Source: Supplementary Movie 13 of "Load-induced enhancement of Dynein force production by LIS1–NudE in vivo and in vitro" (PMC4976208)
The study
The authors hold single lipid droplets in living COS1 cells with a fixed optical trap, follow their attempts to move out along microtubules, and test what the dynein regulators LIS1, NudE/NudEL and dynactin p150 contribute.

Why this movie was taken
It is an example from cells treated with LIS1 siRNA (20 nM, measured 48 h after transfection). Single panel, transmitted-light DIC, no fluorescent marker. Lipid droplets are the round bodies with one bright and one dark side; those trapped in the study were about 0.4 to 0.76 µm wide. The trap beam is not visible; a printed label "Trapped -->" points to the held droplet. "Plus Ends" is printed at upper left, presumably marking the side towards microtubule plus ends (cell periphery); minus ends lie towards the cell centre. A running clock is printed at the bottom (3337.643 to 3487.485, apparently seconds, unit not stated). The field differs between first and last frames; whether the clip is continuous is not stated. Scale bar 1 µm.

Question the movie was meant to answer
How does a lipid droplet behave in the optical trap when LIS1 is reduced, and does its behaviour change over repeated attempts to leave?

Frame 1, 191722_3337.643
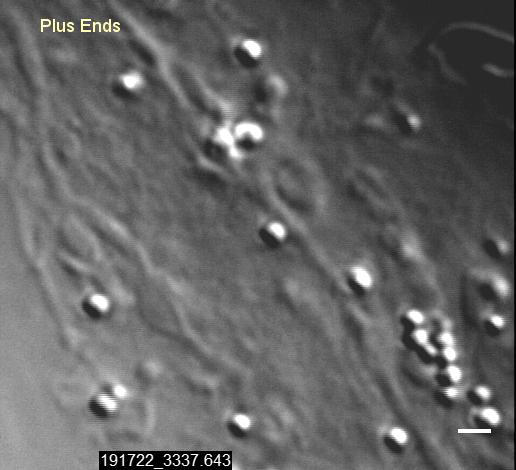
Lipid droplets in this COS1 cell are cargo for opposing motors: dynein hauls them along microtubules toward the minus ends near the cell centre, while kinesins, chiefly kinesin-1 in other work on droplets, pull toward the periphery. Each droplet is a neutral-lipid core under a phospholipid monolayer. Its high refractive index gives the strong DIC relief here and also lets a laser trap grip it. The trap pulls back harder the further a droplet moves from its centre, so each excursion tests how much force the motors make and how long they hold on. In vitro, LIS1 working with NudE/NudEL keeps dynein bound to the microtubule under load; siRNA should have lowered LIS1 here, though residual protein probably remains. The test is whether dynein still strengthens its pull over repeated attempts.

At this moment no droplet is marked as trapped, so the frame gives a starting layout. Single droplets lie dispersed through the cytoplasm, and a chain of them is packed on the side away from the plus-end label. Thin, winding organelles, probably mitochondria, run roughly along the plus–minus axis, consistent with microtubule tracks, which are themselves not resolved. One still frame cannot show which droplets are moving, or whether LIS1 loss has altered their distribution.

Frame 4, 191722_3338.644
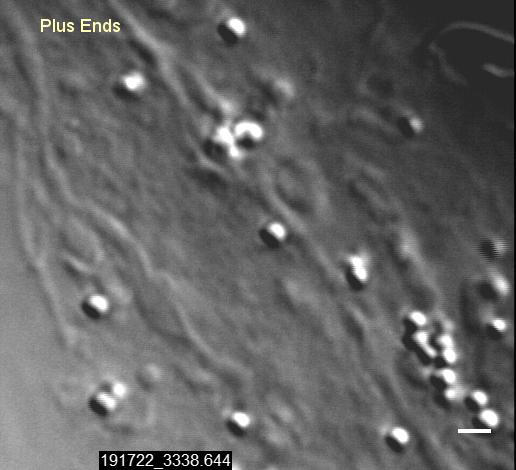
One droplet makes a sustained outward run, so a plus-end motor, probably kinesin-1, is carrying it along a microtubule without detectable opposition from dynein. It covers about 0.85 µm in one second toward the marked plus-end side, in near-equal steps along a nearly straight path. That persistence and speed fit motor transport better than diffusion. Cytoplasmic flow is unlikely because most neighbouring droplets stay almost still, perhaps anchored, held by balanced motors or lacking engaged ones.

Near the packed chain, what looked like a single droplet proves to be two bodies. The fainter one shifts roughly half a micrometre away within a third of a second, then lies closer to its partner again by the end. A brief motor pull against a tether or a loose thermal excursion could each do this.

Outward transport therefore works in this LIS1-siRNA cell, but a kinesin run does not test dynein's response to load. No droplet is labelled as trapped yet.

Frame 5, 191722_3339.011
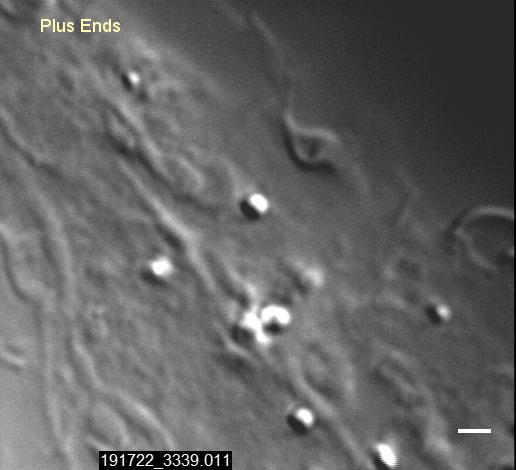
The plus-end run continues, so kinesin is probably still engaged, with no sign of a reversal or a stall from dynein pulling back. Nearly everything in view shifts together by about 5.7 µm, keeping its spacing, because the field was repositioned; this is not bulk transport or cytoplasmic flow. Measured against the joined pair, the earlier runner advances about 0.3 µm further outward in 0.37 s. That is close to 0.85 µm/s, matching its earlier pace and within the range reported for kinesin-1. The smaller droplet nearer the plus-end label entered with the new field and is not the runner.

The droplet pair joined by bright material and the other single droplets hold their relative positions, so they still look anchored or without net motor force. The view now takes in more of the cell's margin, where droplets are sparse.

The operator is probably bringing the runner to the fixed trap, but no droplet is marked as trapped, so dynein's response to load remains untested.

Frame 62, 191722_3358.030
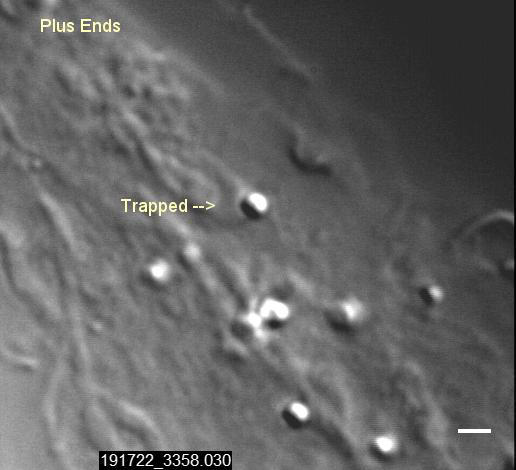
Kinesin's outward run ends at the trap. The labelled droplet is the earlier runner, still in its place relative to the joined pair; it stops by about 3339.3 and carries the label from 3340. A working plus-end motor was therefore on it moments before, and the trap has probably stalled it or it has let go. It then stays within about 0.04 µm of one spot in every frame to 3358, with frames a third of a second apart, so neither motor makes a lasting pull. Motors may be detached, evenly opposed or too weak against the trap. This says nothing yet about LIS1 specifically.

Transport nearby has not stopped. A small droplet appears by 3348 beside a thread-like organelle, moves about 0.9 µm toward the minus-end side between 3352 and 3356, most of it within a second, then slips back about 0.3 µm as it dims, perhaps leaving focus. Residual dynein activity could explain the run, as could being dragged by the organelle. A fainter round body beside the joined pair, a droplet or large vesicle, shifts about 1.5 µm net, also roughly minus-ward, too slowly to separate motor pulling from drift.

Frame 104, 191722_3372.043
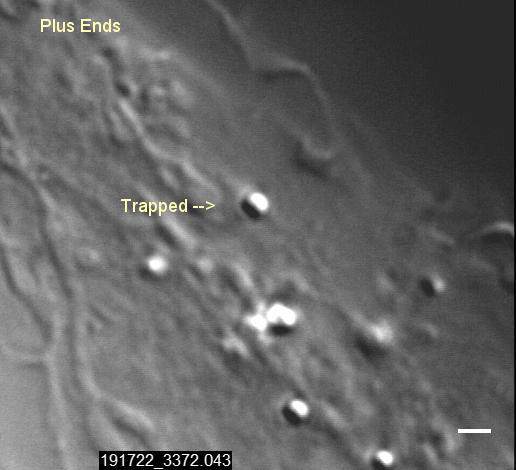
The trapped droplet makes no lasting pull on the trap: it stays within about 0.03 µm in every frame, so neither dynein nor kinesin is holding on long enough to displace it. Dynein's response to load is still untested.

Outside the trap, the round body beside the joined pair strengthens the case for motor transport. It travels about 2.1 µm minus-ward between 3358 and 3365, initially near 0.5 µm/s, and pauses until about 3369. It then reverses sharply, covering about 1.3 µm back toward the plus-end side within a second, and creeps some 0.5 µm minus-ward again by 3372. The joined pair barely moves, arguing against field drift or broad flow. Residual dynein, then kinesin taking over, then dynein or an elastic recoil would fit, though being dragged by another organelle remains possible. Its blurring and resharpening suggest the path also changes depth.

Some minus-end transport therefore probably survives LIS1 siRNA, but this motion says nothing about how dynein holds under the trap's force.

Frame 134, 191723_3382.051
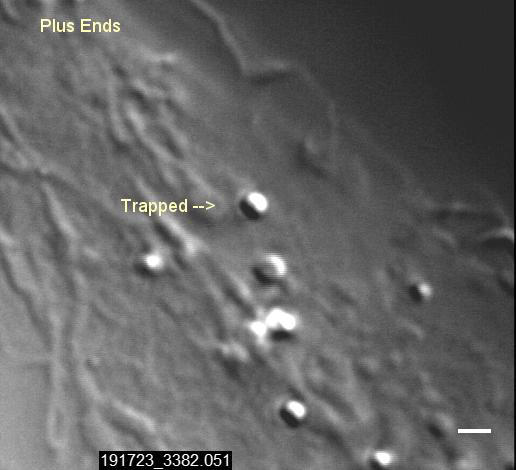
The trapped droplet still makes no lasting pull: it stays within about 0.03 µm in every frame, so dynein under load has yet to show itself.

The free round body beside the joined pair resumes its plus-ward trip, probably with kinesin engaged. It is nearly still until about 3374.7, then covers about 2.7 µm by 3377.4, reaching roughly 1.2 µm/s. It slows next to the pair and pauses for more than three seconds, until about 3381, then advances almost another 1 µm, ending about 2 µm from the trapped droplet. The pair holds its place, so flow is unlikely.

The pause could reflect crowding by the pair, motor detachment, a microtubule crossing or dynein pulling back; its position does not distinguish these. No minus-ward reversal larger than about 0.1 µm appears during the pause, so any dynein engaged did not win. The net 3.8 µm run confirms robust outward transport here, but cannot be attributed to LIS1 loss without a control.

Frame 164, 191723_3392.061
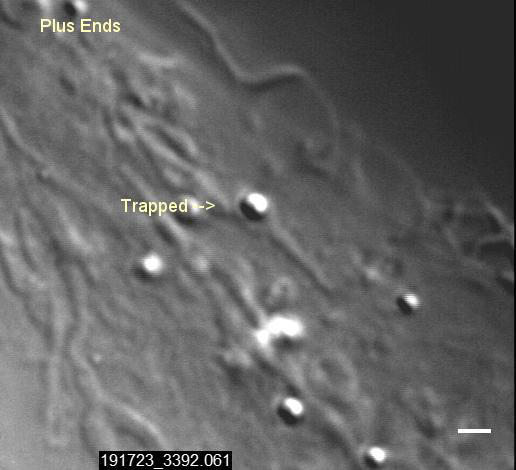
The trapped droplet makes its first resolvable tug. From about 3385 it creeps roughly 0.06 µm toward the minus-end side, holds for about half a second near 3387 and is back at the trap centre by 3388, while the surrounding cytoplasm stays still. A weak dynein pull that lets go under the trap's load would fit; so small a movement could also be a nudge from neighbouring organelles.

The free round body completes its plus-ward trip and then stops, so kinesin probably carried it past the trap region before losing its grip, meeting an obstacle or being balanced by dynein. It covers about 2.4 µm by 3384, peaking near 1.5 µm/s, then slows over another 0.8 µm by 3386. It settles near the thread-like organelles, about 2 µm from the trapped droplet, with no resolvable minus-ward reversal.

A thin thread becomes visible beside the trapped droplet from about 3389, and its minus-ward tip reaches roughly 0.9 µm further between 3390 and 3392, near 0.5 µm/s. A mitochondrion or membrane tubule drawn along a microtubule, perhaps by residual dynein, would fit, but a structure coming into focus could look similar. Its contact with the droplet is unproven.

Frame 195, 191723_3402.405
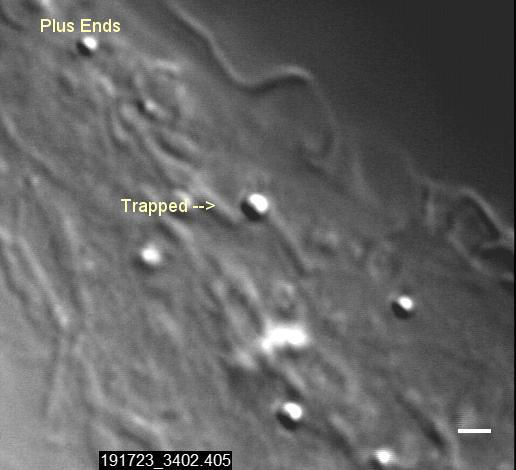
The trapped droplet stays within about 0.04 µm of the trap centre, so after its weak tug no motor is holding on against the load.

The thread beside it behaves like a membrane tubule or thin mitochondrion pulled by motors and then let go. Its minus-ward tip extends roughly another 2 µm by about 3395, near 0.6 µm/s, then retreats about 1.5–2 µm by 3397 and shortens more slowly afterwards. This strengthens motor pulling, probably by dynein, over simple refocusing, with recoil under membrane tension or a plus-end motor drawing it back. The droplet is not displaced with it, so any link is weak or the trap resists it.

Free cargo also moves inward. The droplet nearest the plus-end label travels about 1.1 µm minus-ward by 3399, only about 0.2 µm/s, then stops. The round body that had run outward makes a quick round trip: about 0.9 µm minus-ward by 3395, coming within about 1.2 µm of the trapped droplet, then back to its former place by 3397. Residual dynein followed by kinesin, or elastic recoil, would fit this reversal better than drift; slow organelle dragging remains possible for the first droplet.

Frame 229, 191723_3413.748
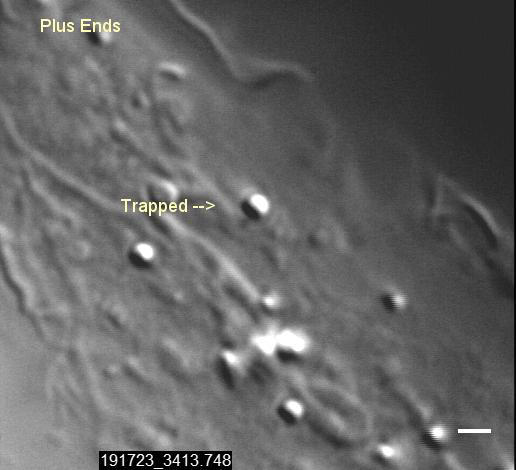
The trapped droplet is displaced for several seconds but does not leave. From about 3402 it creeps minus-ward to roughly 0.1 µm from the trap centre by 3406, then swings about 0.1 µm sideways at 3407.7 and is almost back by 3409.5. The thread beside it curls against it during this swing, so a passive shove is as likely as a dynein pull. A second slow minus-ward creep starts near 3410 and reaches about 0.06 µm by 3413, falling back slightly by 3413.7. This direction fits dynein pulling weakly against load, although a faint organelle still touches the minus-ward side. Field position is steady, so these are real movements in the trap.

The thread bends, blurs and shortens from 3405, with a faint remnant beside the droplet to about 3410. Continued retraction or bending out of focus would fit. Between 3411.7 and 3413.7 the focus shifts, and the held droplet stays sharp while its surroundings change, as expected if the trap carries it along with the focal plane.

The free droplet nearer the cell margin moves back and forth by 0.3–0.5 µm, as brief alternating motor engagement or a loose tether would allow. Extra droplets around the pair probably came into focus rather than arriving.

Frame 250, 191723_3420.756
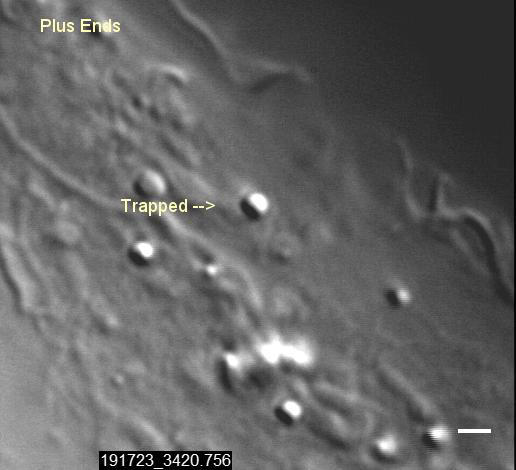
The trapped droplet makes a failed minus-ward escape attempt. It keeps creeping toward the minus-end side until it lies about 0.08 µm from the trap centre at 3416.4, then falls back within a third of a second and stays within 0.02 µm afterwards. The field is steady throughout, so this slow build and sudden release fit dynein holding against the trap and then detaching. Similar quick falls to the trap centre from within 0.2 µm are scored as failed attempts in related droplet work [PMC6335402]. A faint organelle touching its minus-ward side could instead have pulled it and slipped.

The smooth round body between the trapped droplet and the plus-end label can be followed back to the body that ran outward earlier. In focus it shows a pale centre, so it is probably a large endosome or vacuole, although an out-of-focus droplet could look similar. It creeps about 0.6 µm plus-ward after 3416, near 0.15 µm/s, so weak motor pulling or drag by neighbouring organelles could explain it.

The thread-like organelle running toward the joined pair, probably a mitochondrion, bends from nearly straight into a hook by 3420, as if forced or released unevenly along its length. At the cell margin a membrane fold becomes more distinct, consistent with actin-driven ruffling.

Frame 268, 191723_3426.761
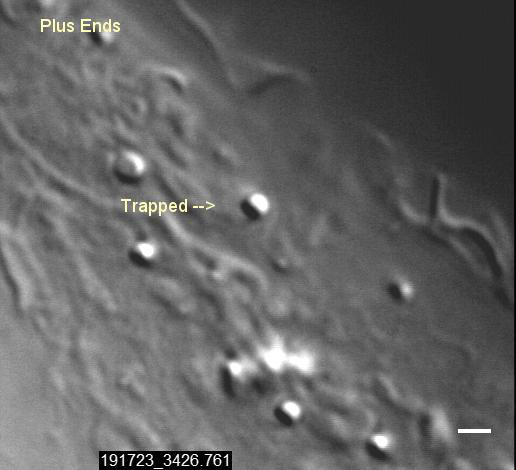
The trapped droplet rests after its failed attempt: it stays within about 0.02 µm until 3426, when a drift of about 0.04 µm toward the minus-end side begins. Whatever motor pulled before has let go and has not clearly re-engaged.

The smooth round body, perhaps an endosome or vacuole, now looks more like motor cargo. It barely moves until about 3423, then covers roughly 0.7 µm plus-ward by 3425.8, near 0.35 µm/s, and stops. This burst, while the neighbouring droplet holds still, weakens drift as an explanation. Kinesin working against drag or a tether would fit, although pulling by the adjacent thread-like organelle remains possible.

That organelle, probably a mitochondrion, shows two limbs reaching toward the joined pair from about 3422. The limb nearer the trapped droplet then loses its visible continuity with the pair after 3424.8 and ends in a short, curved tip. Retraction after an attachment lets go is plausible, but bending out of focus could look the same. The small droplet beside it fades without travelling, consistent with a change in depth.

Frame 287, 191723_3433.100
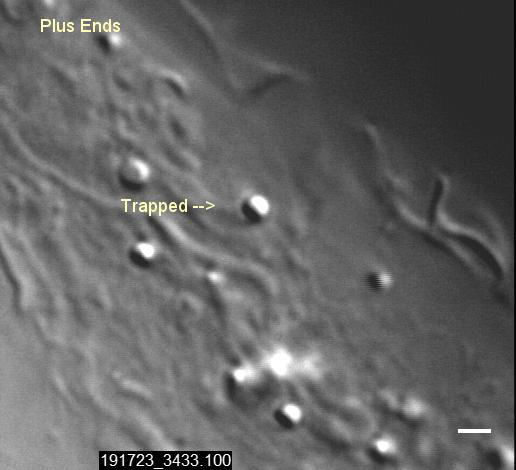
The trapped droplet starts another minus-ward pull. It moves about 0.06–0.07 µm toward the minus-end side by 3429, slips only part of the way back by 3430.5, and by 3433 has climbed again to about 0.08 µm. The surrounding field moves by no more than about 0.02 µm from 3433, so shared drift does not account for this. Dynein holding on through a partial slip would fit, perhaps with more than one motor, though this is a guess. No organelle is seen pressing on the droplet.

The free droplet near the cell margin probably gets a short kinesin pull. It barely moves until 3427.8, then jumps about 0.7 µm plus-ward within a second, slips back about 0.2–0.3 µm, and by 3433 has regained that ground. Brief engagement followed by motor release, elastic recoil or a short dynein pull would all fit.

The smooth round body gives back about 0.25 µm of its plus-ward gain, consistent with relaxation after kinesin lets go or weak dynein pulling. The membrane fold at the cell margin becomes more distinct toward the plus-end side, as continued actin-driven ruffling or a change in depth could produce.

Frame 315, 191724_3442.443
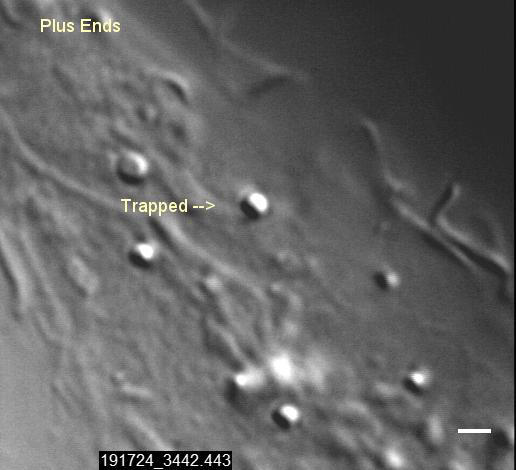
The trapped droplet makes its strongest minus-ward attempt, and it fails. It reaches roughly 0.17 µm from the trap centre at 3434.7, is held near 0.13 µm for about two seconds, then falls back within a third of a second by 3436.8 and stays within about 0.02 µm. Nothing is seen pressing on it and the background is still, so a dynein pull that stalls and then detaches is the best reading. It goes further than the attempt that ended at 3416, so some load-bearing dynein probably remains after LIS1 siRNA. The sudden fall fits detachment short of escape.

Motors also keep moving free cargo. In the crowded minus-ward region a droplet sharpens by 3440.8 and moves about 0.7 µm plus-ward by 3442.4, near 0.4 µm/s, while the neighbouring pair holds still. Kinesin probably carries it, though it may have risen into focus from one of the blurred bodies there. The droplet near the cell margin mostly jitters by about 0.3 µm.

From about 3439 thread-like organelles again appear to reach toward the pair, by motor-driven extension or return to focus. The marginal membrane folds straighten and shift, consistent with actin remodelling.

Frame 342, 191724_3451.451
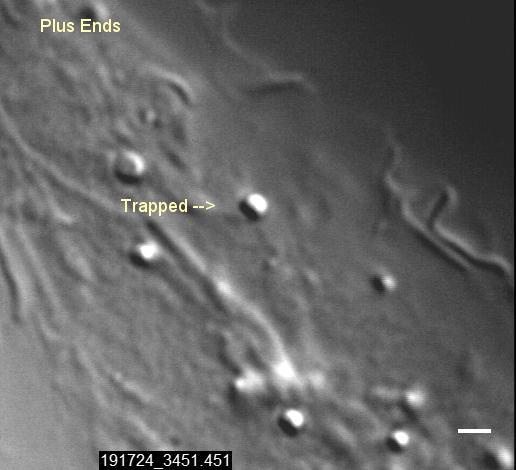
The trapped droplet does not repeat its large minus-ward pull. It shifts only about 0.05 µm near 3448.8, partly sideways to the track, and settles back gradually to about 0.02 µm by 3451. With no sudden release, a brief weak motor engagement or a push from nearby cytoplasm would both fit. The pull that reached 0.17 µm has therefore not led to a stronger one within the next 15 s.

Free cargo gets short, reversible pulls. The droplet near the cell margin flicks about 0.3 µm plus-ward at 3447 and is mostly back in the next frame; thermal motion on a loose tether or a very brief motor pull could do this. The minus-ward droplet that had been moving outward gains only about another 0.4 µm by 3445 before blurring. A body sharp there at 3449.8 lies about 0.6 µm back; it could be the same droplet after a reversal, but continuity is lost.

The thread-like organelle, probably a mitochondrion, becomes one smooth strand running to the bright bodies by 3448 and stays so. Motor-driven extension or settling into focus could explain this. A marginal membrane fold shifts about half a micrometre outward, consistent with actin remodelling.

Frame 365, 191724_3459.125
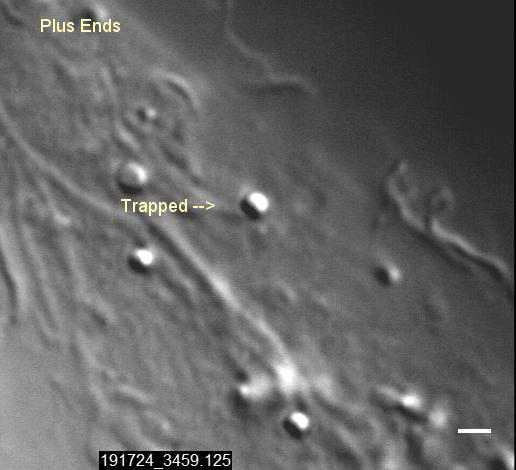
The trapped droplet stays quiet, within about 0.03 µm of the trap centre, so its motors are detached, balanced or too weak to displace it. No renewed dynein pull follows the earlier attempts here.

Short, unsteady forces still act on free cargo. The droplet near the cell margin holds still until 3454.1, then jumps about 0.45 µm obliquely, marginward and partly minus-ward, in about a second. It drifts back plus-ward by 3459. The bright bodies nearby barely move, so a brief dynein pull followed by recoil or kinesin fits, as does a tether loosening. The smooth round body slips about 0.3–0.4 µm minus-ward, starting around 3454; the nearest droplet shifts about 0.2 µm, so local cytoplasmic drift may contribute.

The probable mitochondrion loses its bends by 3457.8, consistent with tension along its length. In the crowded minus-ward region, a sharp droplet disappears as a blurred body emerges about 1.4 µm away, mainly sideways; rapid transport or a depth change could explain this. The marginal folds also lose their sharp outlines, consistent with continued ruffling.

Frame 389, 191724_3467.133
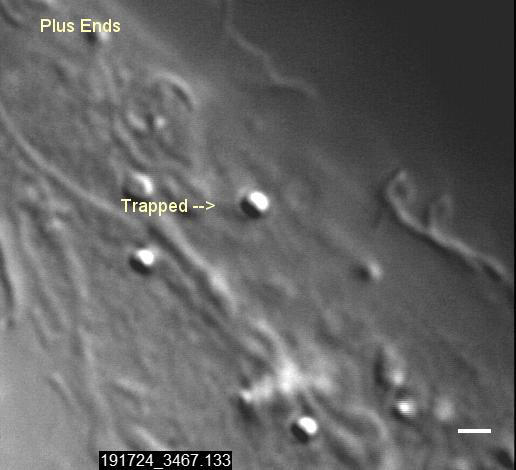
The trapped droplet is pushed or pulled the other way. From about 3459.5 it moves plus-ward, reaching roughly 0.16 µm from the trap centre at 3463.8, then returns within a second. A kinesin attempt would fit the direction, but a small body approaches its minus-ward side from about 3459 and lies against it during the whole displacement. The droplet falls back just as that body shifts to its other side at 3464.4, so a shove from passing cargo is at least as likely.

Free cargo on both sides moves slowly. The smooth round body slips about 0.3 µm inward, mostly late and with a change in depth, and a droplet emerges from behind the plus-end label, about 0.6 µm inward. The closest droplet barely moves, so broad drift fits poorly; residual dynein or a shared pull on linked organelles is likelier.

The droplet near the cell margin starts after 3462.8, travels about 0.8 µm obliquely plus-ward by 3465.8, near 0.3 µm/s, then slips back about 0.4 µm. Kinesin pulling against a tether would fit. In the crowded minus-ward region, an elongated body moves obliquely plus-ward after 3464.5. The probable mitochondrion loses its smooth continuity, consistent with slackening or bending out of focus.

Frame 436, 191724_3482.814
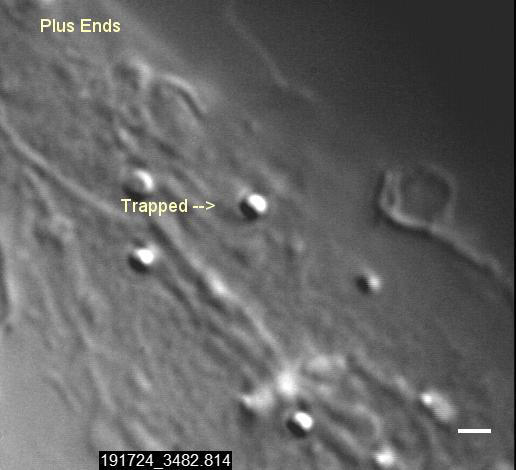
The trapped droplet is jostled rather than escaping. After lingering about 0.04 µm plus-ward it shifts near 3474.5 by about 0.08 µm, mostly sideways to the track, and recovers by 3476. A small body appears at its flank as this happens and then slides off minus-ward, so a passing organelle probably pushed it aside. No minus-ward attempt like the one released at 3436 recurs.

Free cargo in this LIS1-siRNA cell still moves inward. The droplet near the plus-end label barely moves until about 3477.5, then travels roughly 1.3 µm minus-ward by 3482.8, near 0.25 µm/s, blurring as it nears a curved organelle. Neighbouring droplets hold still, so residual dynein or organelle dragging fits better than flow. The droplet near the cell margin darts about 0.4 µm minus-ward in the last second, by a brief motor pull or tether recoil.

In the crowded minus-ward region, one body shifts about 0.7 µm minus-ward between 3477.5 and 3480 and meets its blurred neighbour; overlap or docking is as likely as fusion. The probable mitochondrion regains a smooth strand by 3472. A marginal fold opens into a loop about 2 µm across, probably an actin-driven ruffle curling over; closure into a macropinosome is not shown.

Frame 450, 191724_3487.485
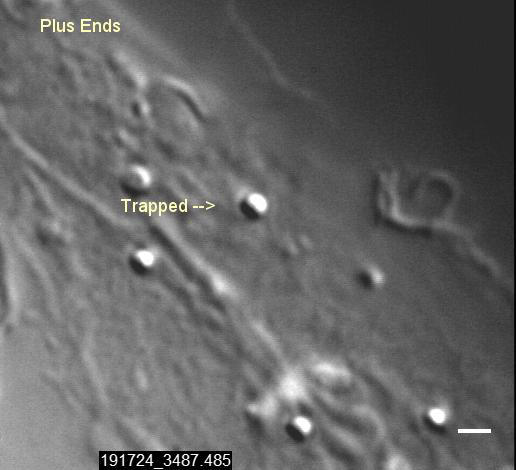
The trapped droplet reaches the end of the movie still held, within about 0.04 µm of the trap centre. No minus-ward attempt as large as the 0.17 µm one released at 3436 has followed in about 50 s, so the stronger pull was not sustained or built upon. That is what a failure of dynein to adapt after LIS1 siRNA would look like, but detached or balanced motors would look the same in one droplet without a control.

Free cargo still experiences short forces. The droplet near the cell margin springs back about 0.3 µm plus-ward in the first third of a second, so its preceding dart was only a brief excursion, and then slips about 0.2 µm minus-ward by the end. A short motor pull or motion on a loose tether would fit.

In the minus-ward region, the two touching bodies change relative focus, then show one sharp droplet by 3487.5. It is no larger than its neighbours, so stacking in depth or one body leaving focus fits better than fusion.

The marginal ruffle curls inward and its loop opens on the plus-end side, so no macropinosome closure is seen.

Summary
Lipid droplets in this LIS1-siRNA COS1 cell are cargo for opposing motors: kinesin pulls toward the periphery, dynein toward the centre, and the trap resists whichever wins. One droplet ran plus-ward at about 0.85 µm/s (3337–3339); the field was moved so that this same droplet was caught in the trap. It then sat within about 0.04 µm until 3385. After that it made small minus-ward excursions that all fell back: about 0.06 µm (3385–3388), about 0.1 µm with a curling thread against it (3402–3409), about 0.08 µm ending in a fall within a third of a second (3410–3416.7), and the largest, about 0.17 µm, held near 0.13 µm before an equally sudden fall (3428–3436.8). A plus-ward displacement of 0.16 µm (3459–3464) and a sideways one (3474) came with small bodies touching the droplet, so passing cargo probably pushed it. It never escaped. Free cargo kept moving: a round body, a droplet or more likely a large vesicle, travelled minus-ward (3358–3365), reversed sharply at 3369, then ran plus-ward at about 1–1.5 µm/s (3375–3386). Kinesin probably drives the outward runs. Residual dynein could explain inward ones, though organelle dragging remains possible.

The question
Partly answered. With LIS1 reduced, this droplet pulls minus-ward only weakly and briefly, and no attempt carries it out of the trap. The attempts are not identical: their size rises from about 0.06 to 0.17 µm by 3434.7 (visible in the frames near 3433 and just after), but no comparable minus-ward pull follows in the remaining 50 s to 3487. So there is no sustained strengthening. In wild-type COS-1 cells, dynein force and persistence usually grow over successive attempts, detectably by attempt 2 or 3 [PMC6335402]. In the study's Supplementary Movie 3, captioned as escape after adaptation, a labelled minus-end try moves the droplet by roughly two-thirds of its apparent width; the largest here is under a quarter. In another LIS1-siRNA movie (Supplementary Movie 14), labelled minus attempts give way to "No big Attempts". These fit lost adaptation, but trap strength may differ between movies, one droplet cannot show the cause, and some displacements here involve neighbouring organelles. Faster position records with calibrated trap stiffness, many droplets and control-siRNA cells would decide it.

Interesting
First, a thin thread beside the trapped droplet extended minus-ward at about 0.5–0.6 µm/s (3390–3395), recoiled by 3397, then curled against the droplet and faded by about 3410. It could be a membrane tubule or mitochondrion pulled by residual dynein, then released. Motor pulling is moderately likely; identity is uncertain. Labelling ER, mitochondria and microtubules, with acute dynein inhibition, would test this.

Second, the slow build and sudden fall of the 3410–3416.7 and 3428–3436.8 attempts suggest that the motors left after LIS1 siRNA can still bear some load for seconds before detaching. Residual LIS1, or dynein acting without it, are both possible; the first is a guess. Repeating the trap test with stronger depletion and LIS1 rescue would separate them.

Third, a marginal fold opened into a loop about 2 µm across by 3482, then curled inward without visible closure by 3487. Actin-driven ruffling is likely; a macropinocytic attempt is only a guess. LifeAct imaging and fluid-phase dextran uptake, compared with control siRNA, would test both that guess and any LIS1 effect.

